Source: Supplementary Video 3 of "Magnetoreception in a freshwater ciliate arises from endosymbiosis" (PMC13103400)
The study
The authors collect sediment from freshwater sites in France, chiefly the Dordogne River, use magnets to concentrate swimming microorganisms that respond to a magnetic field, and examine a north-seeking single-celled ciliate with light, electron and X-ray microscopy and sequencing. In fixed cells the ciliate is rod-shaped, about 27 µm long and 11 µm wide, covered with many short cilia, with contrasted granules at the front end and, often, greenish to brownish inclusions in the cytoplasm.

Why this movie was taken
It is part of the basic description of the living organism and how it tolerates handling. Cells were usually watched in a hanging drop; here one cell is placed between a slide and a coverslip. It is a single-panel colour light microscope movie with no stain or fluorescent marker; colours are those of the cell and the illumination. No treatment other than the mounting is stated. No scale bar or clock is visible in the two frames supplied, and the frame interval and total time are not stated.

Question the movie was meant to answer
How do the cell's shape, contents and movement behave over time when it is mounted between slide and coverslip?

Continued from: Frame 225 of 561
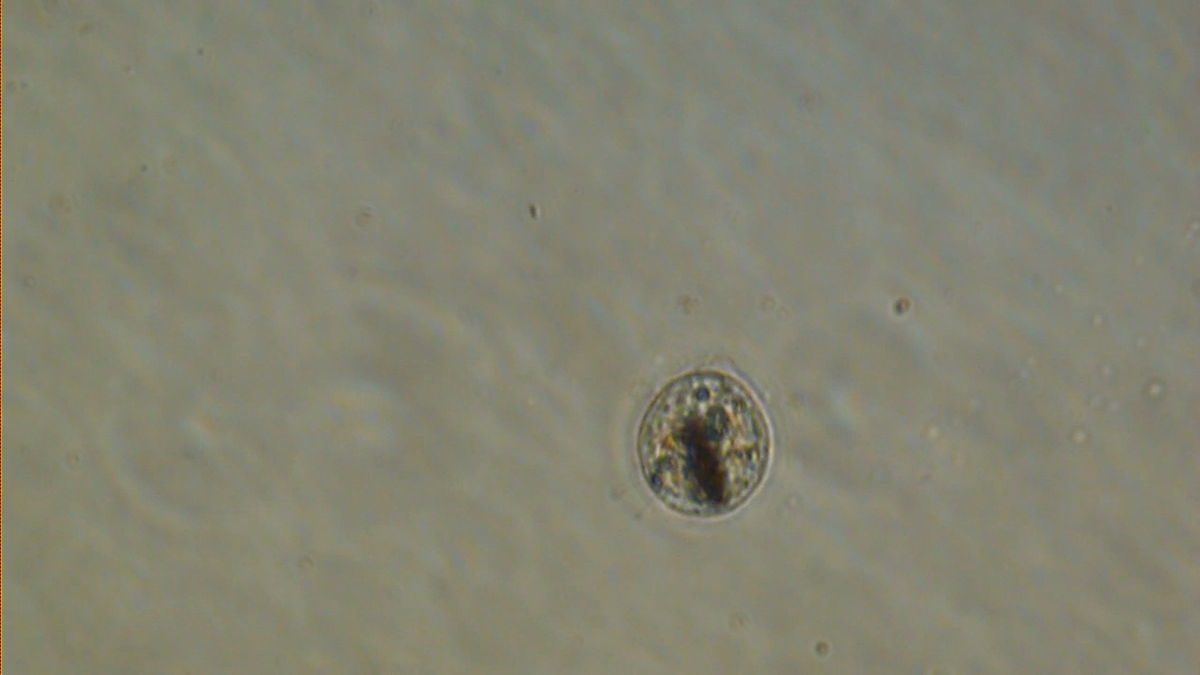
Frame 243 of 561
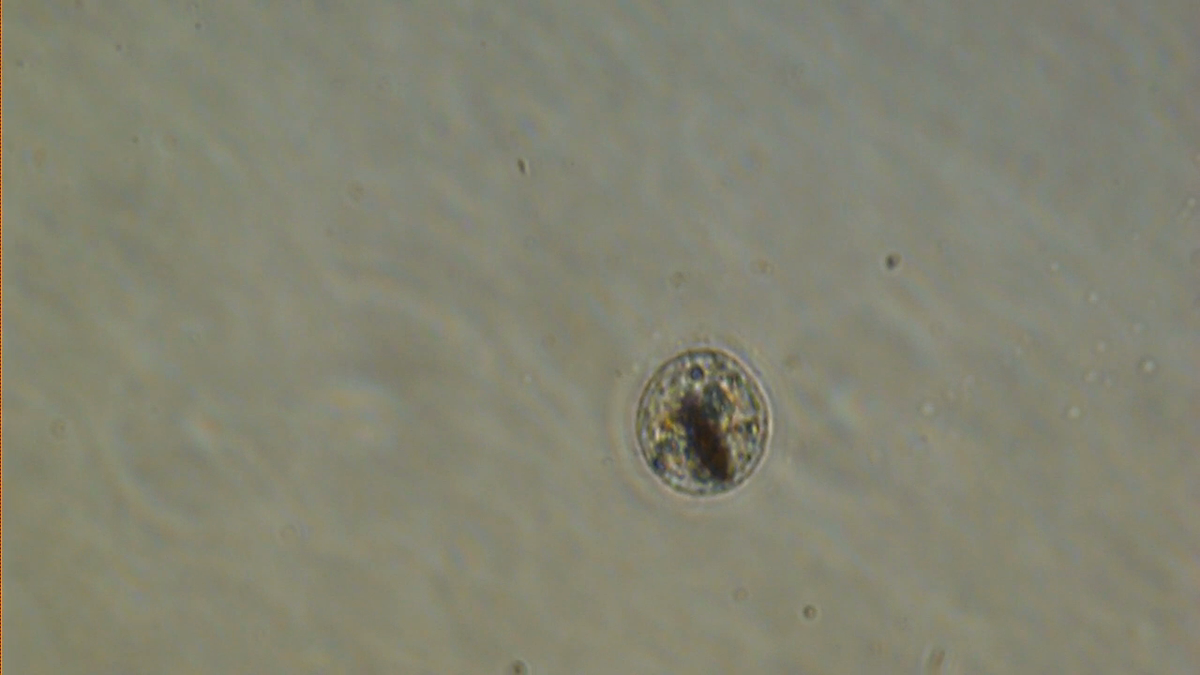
The ciliate has stopped travelling but still turns very slowly, while the water around it keeps moving toward its rear. It shifts backward by about a seventh of its diameter, mostly in one late jump, but fine specks resting on the glass shift by about the same amount with the same timing. The jump is therefore stage or mount movement, and the cell is essentially stationary. Larger particles on both flanks, and one ahead, move backward about twice as far. This fits a cell parked in a current. The flow reaches particles several body widths away, so it need not come from the cell's cilia.

The spindle, small rear vesicle and dark flank granule keep their arrangement but rotate together by about six degrees, continuing the earlier slow turn; the cytoplasm shows no streaming or roll. The spindle regains a sharper outline late as outside particles also change focus, supporting the view that it had not broken down. The cortex stays closed and rounded.

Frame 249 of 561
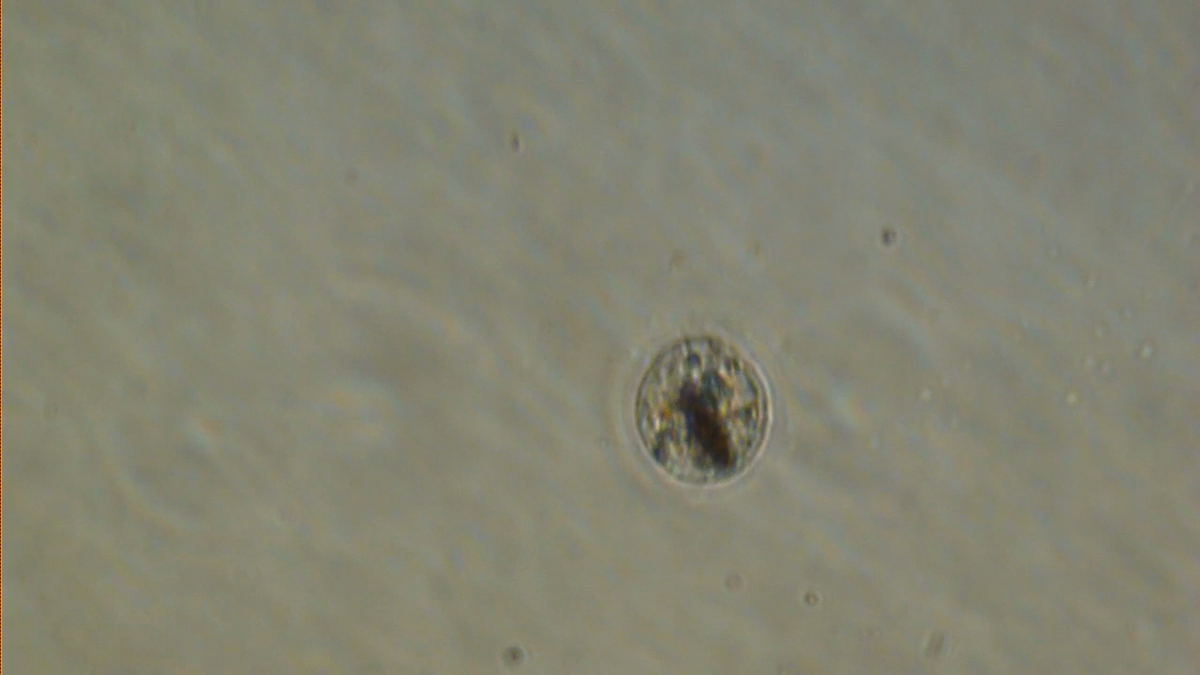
The ciliate remains essentially parked and its cytoplasm is quiet. The cell shifts rearward by about a tenth of its diameter, mostly in the final step, but the fine specks to one side and the particles ahead shift almost equally. This is therefore probably another stage or mount jolt, not a recoil or a reversed ciliary stroke. Within the outline all the contents still rotate together by two or three degrees, so the slow turn goes on.

After allowing for that shift, two dark particles out to either side and rearward of the cell still drift backward, by slightly under a tenth of a cell diameter, while those ahead barely move. A current meeting a stationary body slows just upstream of it and keeps running along its flanks, so passive flow explains this pattern; ciliary pumping is not needed, though not excluded, and no beat is resolved.

The spindle, small rear vesicle and flank granule keep their arrangement, so the late softening of their edges is blur or refocusing, not breakdown. The cortex stays closed, with no leakage and no return to a rod.

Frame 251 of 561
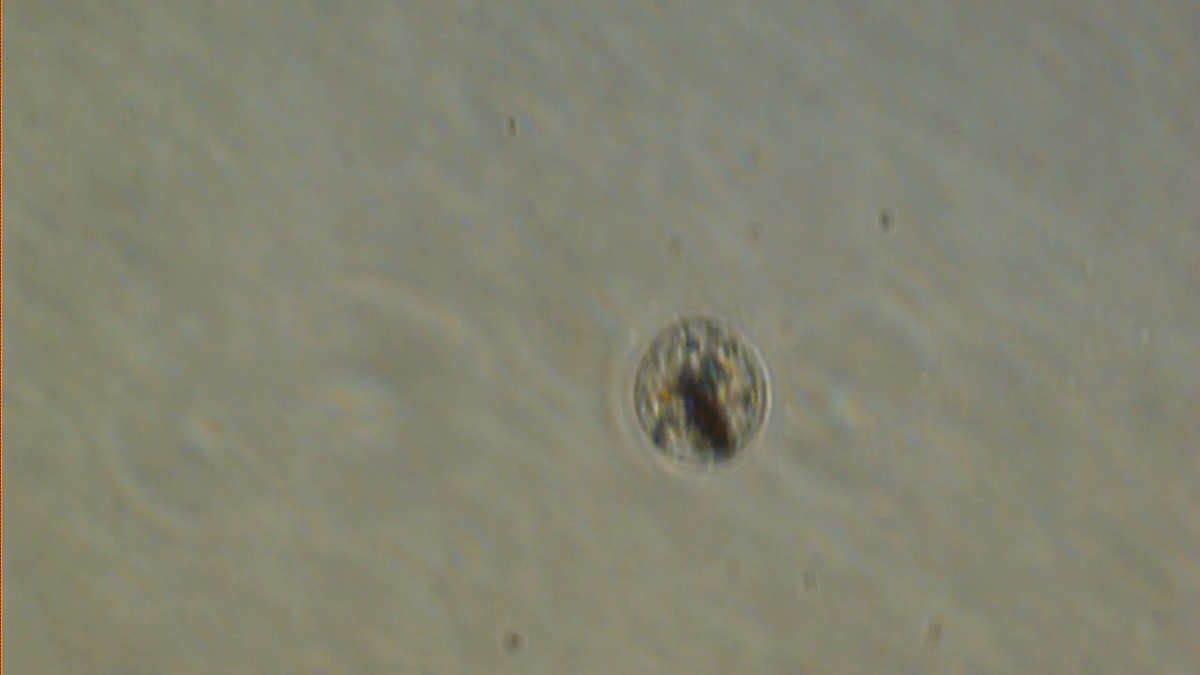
The ciliate shows no activity of its own here: it is not swimming, and any turning is too small to tell over so short a time. In one abrupt step it shifts rearward by about an eighth of its diameter, but the particles ahead, behind and on both flanks move by nearly the same amount in the same direction, while the blurred background marks stay put. The whole mount therefore moved under the optics. The slow backward drift of the flanking particles seen last time cannot be detected over so short an interval.

The spindle inclusion, small rear vesicle and flank granule keep their arrangement, which argues against cytoplasmic streaming or a sudden contraction. Their edges are smeared along the direction of the jolt, as are the particles outside, so this is motion during the exposure and the vesicle has not demonstrably emptied. The cortex withstands the jolt, staying closed and rounded with no visible leakage.

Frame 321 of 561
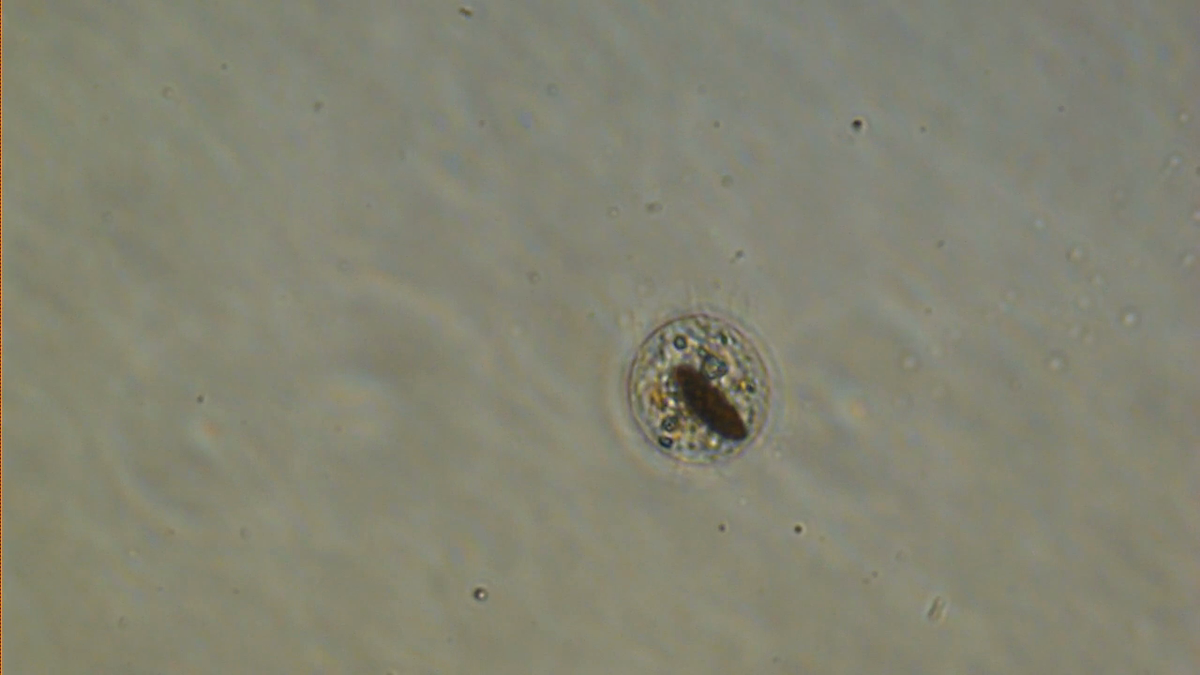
The ciliate is parked in a passive current, but it still turns slowly. The last jolt runs on for a few frames; after that the cell stays within about a tenth of its diameter of a streak and fine specks that are probably stuck to the glass. Its contents rotate together by about ten degrees early on, in the same sense as before, and the spindle swings somewhat farther, by about fifteen; both then come to rest. Two particles rearward on either flank drift steadily backward by about half a cell diameter, those ahead by less, and a speck more than three diameters away to one side moves as fast as any, so cilia need not drive this flow.

Partway through, a focus change reveals a smooth, sharp-edged, intact spindle and several round, dark-rimmed bodies, perhaps vacuoles or storage granules, already present in that plane. When another cell of this study broke open, stiff amber diatoms spilled out, so an ingested diatom is now the best reading of the spindle. Fine straight hairs stand out around the margin, most clearly at the rear. They stay in almost the same place from frame to frame, so these cilia are nearly idle. The cortex remains closed and rounded.

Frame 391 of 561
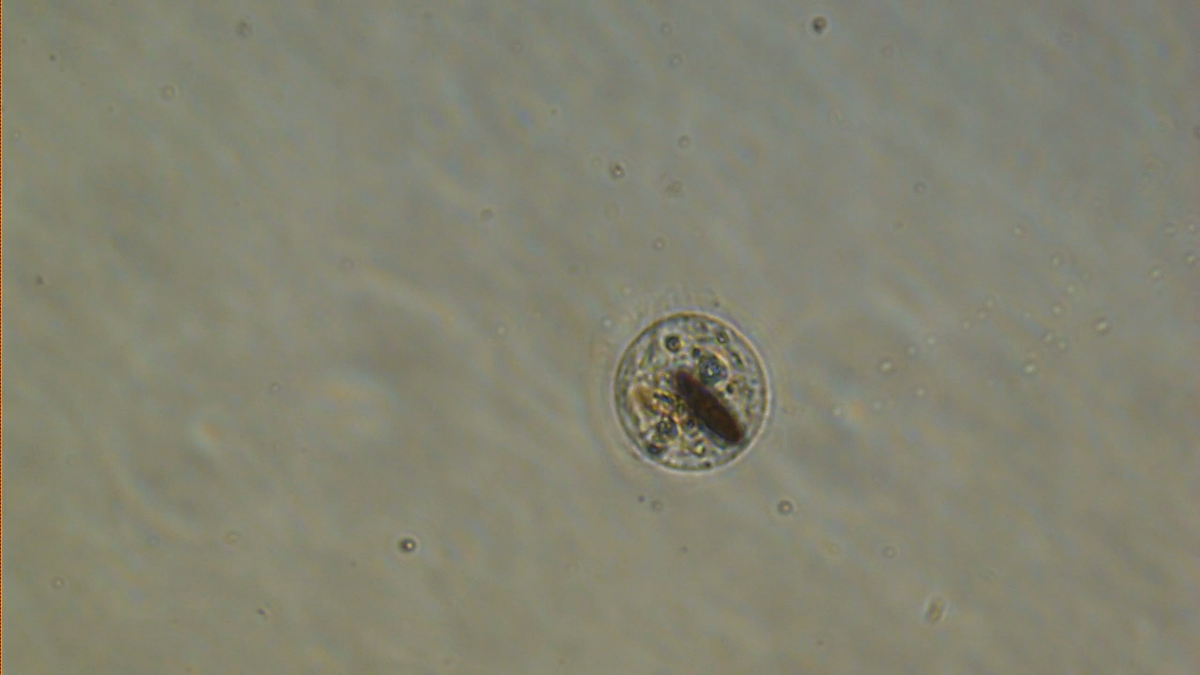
The ciliate is probably being flattened, or is taking up water, while it stays parked. Its outline widens by about 10 percent, mostly in the second half of the interval, and stays nearly circular. The spindle keeps its length and angle, but the round vesicle near the rear and the dark bodies around it move slightly apart, as expected if the cytoplasm spreads around a stiff inclusion. A thinning film that lets the coverslip press down could do this, as could water entering faster than the cell expels it. A focus shift also alters the border and reveals orange-brown, refractile inclusions beside the spindle, so the true expansion may be smaller.

Outside, a particle far to one flank drifts more than a cell diameter obliquely rearward, while several nearer ones move roughly a third to half a diameter, as in a passive current. The rear hairs shift only slowly from frame to frame, with no regular beat, and the cortex stays closed, with no visible leakage.

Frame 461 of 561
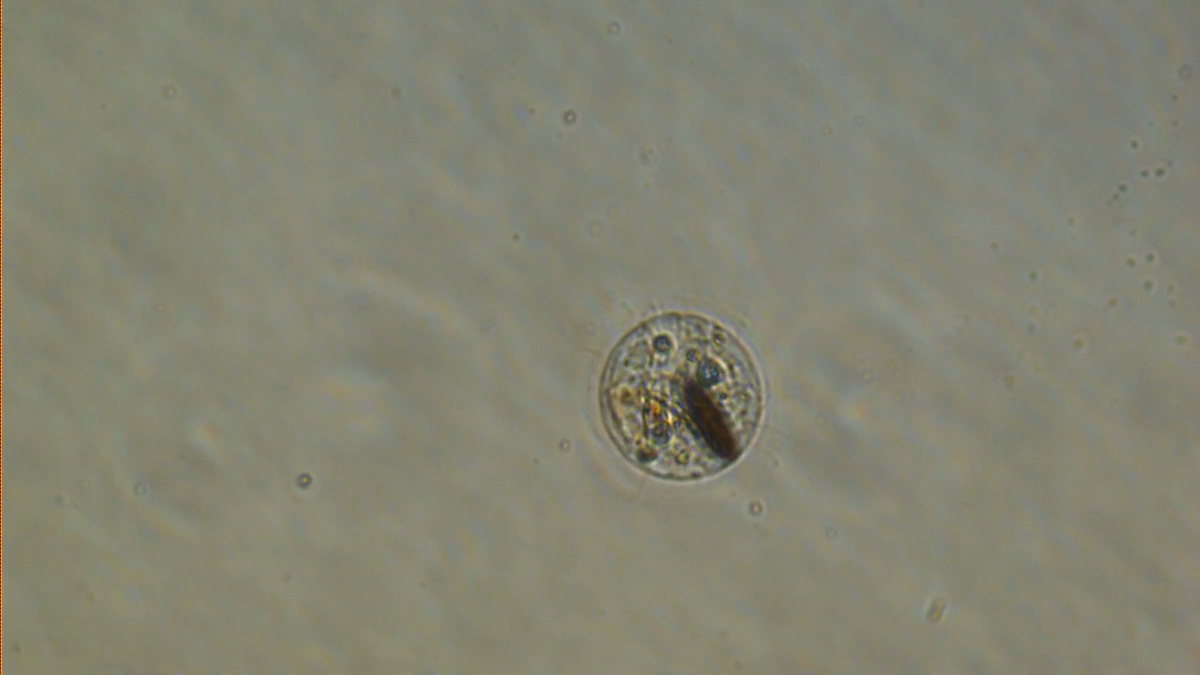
The ciliate is still spreading while parked, probably by flattening, osmotic swelling or both. Its diameter grows gradually by another 7 percent or so, while the spindle keeps its length. The gap between the round vesicle and the dark body nearest the rear widens too, so focus alone is now an unlikely explanation for the expansion.

The spindle slowly swings by about fifteen degrees and shifts toward the flank margin, while the surrounding bodies keep their arrangement. The cell is therefore not turning; a stiff inclusion is probably being displaced as the cytoplasm spreads or is squeezed. Late on, fine dark lines and orange-brown refractile grains sharpen beside it, perhaps a vacuole edge or other food remains brought into focus.

Outside, particles on one flank drift nearly a cell diameter obliquely rearward, while most of those on the opposite flank drift slowly toward the cell. That is not the outflow in all directions expected if a thinning film were being squeezed out. Sparse hairs keep nearly the same positions around the rear for many frames, and the margin flickers no more than empty water, so the visible cilia are idle. The cortex holds without visible leakage.

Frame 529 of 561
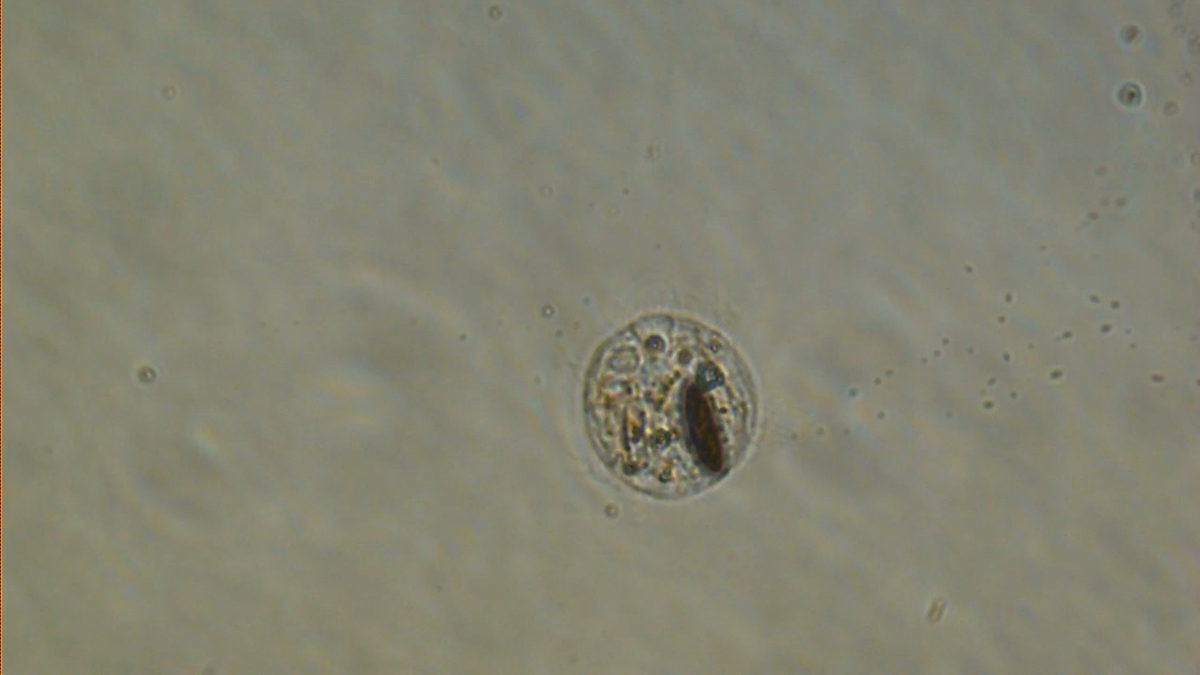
The ciliate keeps spreading while parked, through flattening, water uptake or both. Its diameter grows gradually by about another 8 percent. The spindle swings about fourteen degrees further without the cell body turning, and looks slightly longer and sharper, as if a stiff, tilted inclusion were being pressed into the plane of the film; refocusing contributes. The bodies around it separate into a looser layer. Parallel to the spindle on the far side, a slender rod with clear, refractile walls and amber material inside comes into view, probably a second, mostly emptied diatom.

A pale compartment beside the round vesicle near the rear gradually gains a clear outline and looks larger. It could be a vacuole filling with water, but flattening or focus could also reveal it, and no emptying is seen.

Outside, one far particle drifts more than a cell diameter and another passes the cell, while specks on the opposite flank move toward it. Early on, long hairs on one flank swing slowly rearward over about twenty frames, far from a vigorous beat. Later a thin, clear arc rises just outside the rear margin, perhaps a membrane blister or arched cilia, but the cortex shows no visible leakage.

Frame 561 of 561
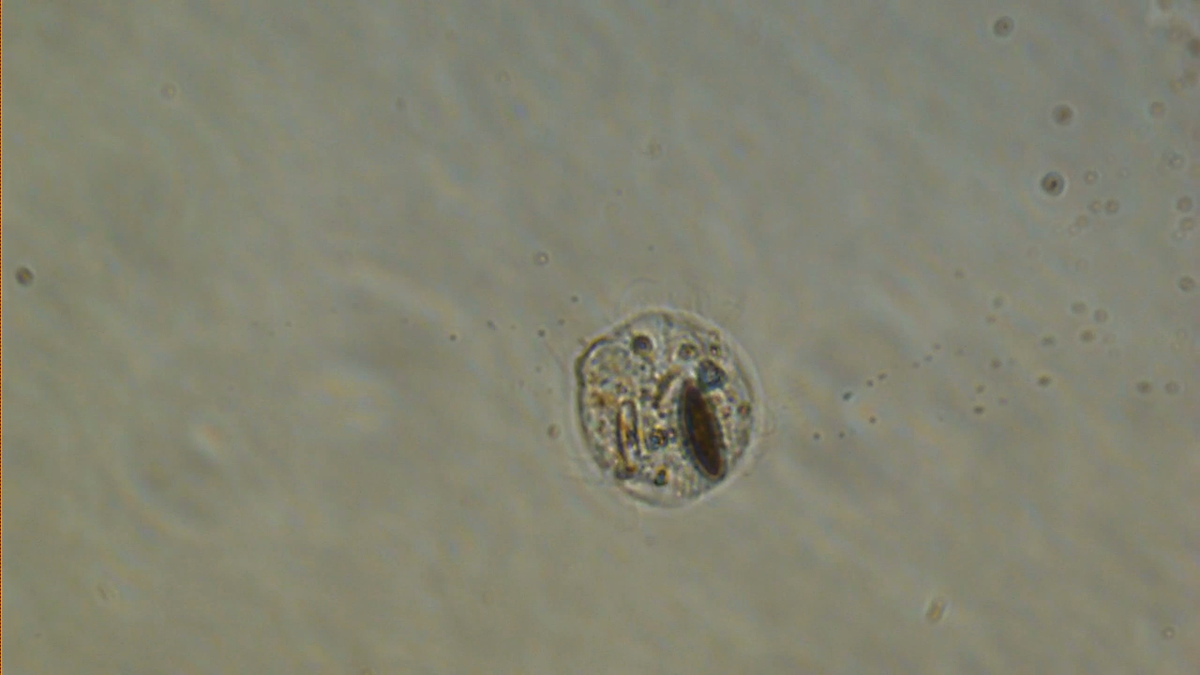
The ciliate's cortex is probably giving way locally under flattening, internal pressure or both. The outline stays nearly circular at first, then a shoulder bulges from one flank near the rear, beside the pale compartment, and grows more angular to the end while the whole cell widens by about another 3 to 4 percent. The compartment enlarges beneath the bulge and its edge becomes less distinct. A vacuole filling with water could be pushing the cortex outward there, but a bleb of cytoplasm through a weakened patch is equally possible. A thin clear dome also persists outside the rear margin, perhaps a second, membrane-only blister or arched cilia.

The spindle holds its angle, so the change is in the cell body rather than another turn. The slender clear-walled rod beside it sharpens further; diatoms with clear shell ends and an amber core were released from another cell of this study, so a second diatom is likely.

Far particles still drift by up to almost a cell diameter, in differing directions, past a stationary cell and stuck specks, so film currents persist. Hair-like projections remain nearly still. The movie ends with the cell distorted but without visible leakage; the authors describe cells starting to break apart at this stage, and this bulge is probably the beginning of that, but rupture is not shown.

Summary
The ciliate is a grazing or predatory cell. Its cortex should hold it as a rod, its cilia should drive swimming, and it packs food into its cytoplasm. Under the coverslip it is already rounded at frame 1, with a long pigmented spindle inside. To about frame 175 it creeps forward by a little over one cell diameter relative to specks on the glass. It goes against a current that fills the whole field, so the flow is not carrying it; weak ciliary beating is the likeliest drive, though a steady outside pull is not excluded. Meanwhile it rocks to and fro by ten to twenty degrees and probably rolls. Creeping then ends, and most of the later shifts to frame 257 are movements of the mount; a slow turn of roughly 25 to 30 degrees continues to about frame 300. By frames 297–321 fine cilia around the rear margin can be seen, and they stay nearly still or swing only slowly. From about frame 340 to 561 the diameter grows steadily, by about a third in all, while the spindle keeps its length, so the cell body spreads around a stiff inclusion. Flattening by the coverslip and water uptake both fit. Near the end the cortex bulges beside an enlarging pale compartment. No leakage is visible.

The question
The movie answers this partly. Shape is clearest: the cell never shows its rod form, stays rounded, then spreads and becomes angular by frame 561. The authors report that cells round and start to break apart within minutes of mounting; the final bulge is probably the start of that, but rupture is not shown. Its contents remain enclosed. Changes before frame 321 largely reflect turning, rolling and focus, whereas later separation of inclusions and a separate swing of the spindle by about thirty degrees accompany real spreading. Movement declines from creeping (to about frame 175), to slow turning in place (to about 300), to rest with idle cilia. The movie cannot separate compression from osmotic swelling or low oxygen, give speeds, or show whether the cell dies. Rounding before frame 1 was not recorded, and magnetic behaviour is not tested.

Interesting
1. The spindle is very probably an ingested diatom: it is stiff, pigmented and about 0.7 of the early cell diameter, and another cell of this study releases amber diatoms when it bursts (Supplementary Video 6). The slender clear-walled rod, visible from about frame 481, is probably a second, mostly emptied one. Confidence is high for the spindle and moderate for the rod. Chlorophyll autofluorescence, silica mapping and algal sequencing from single cells would test this.

2. The pale compartment enlarges beneath the bulge (frames 529–561), and a thin clear dome stands outside the rear margin from about frame 508. The compartment could be a contractile vacuole that fails to empty or a bleb where the cortex has weakened; the dome could be a membrane blister or arched cilia. Confidence is low. Changing external osmolarity while recording vacuole cycles in uncompressed cells, with a membrane dye, would separate these.

3. Travel stops (about frame 175) well before spreading becomes obvious (about frame 340), and the cilia that can be seen afterwards are almost idle. This favours failing ciliary drive over gripping by the glass alone, but cilia could not be resolved well enough earlier to show when they slowed. The order is fairly secure, the cause uncertain. High-speed imaging of cilia in chambers of fixed depth, with depth scans and controlled oxygen, would distinguish them.

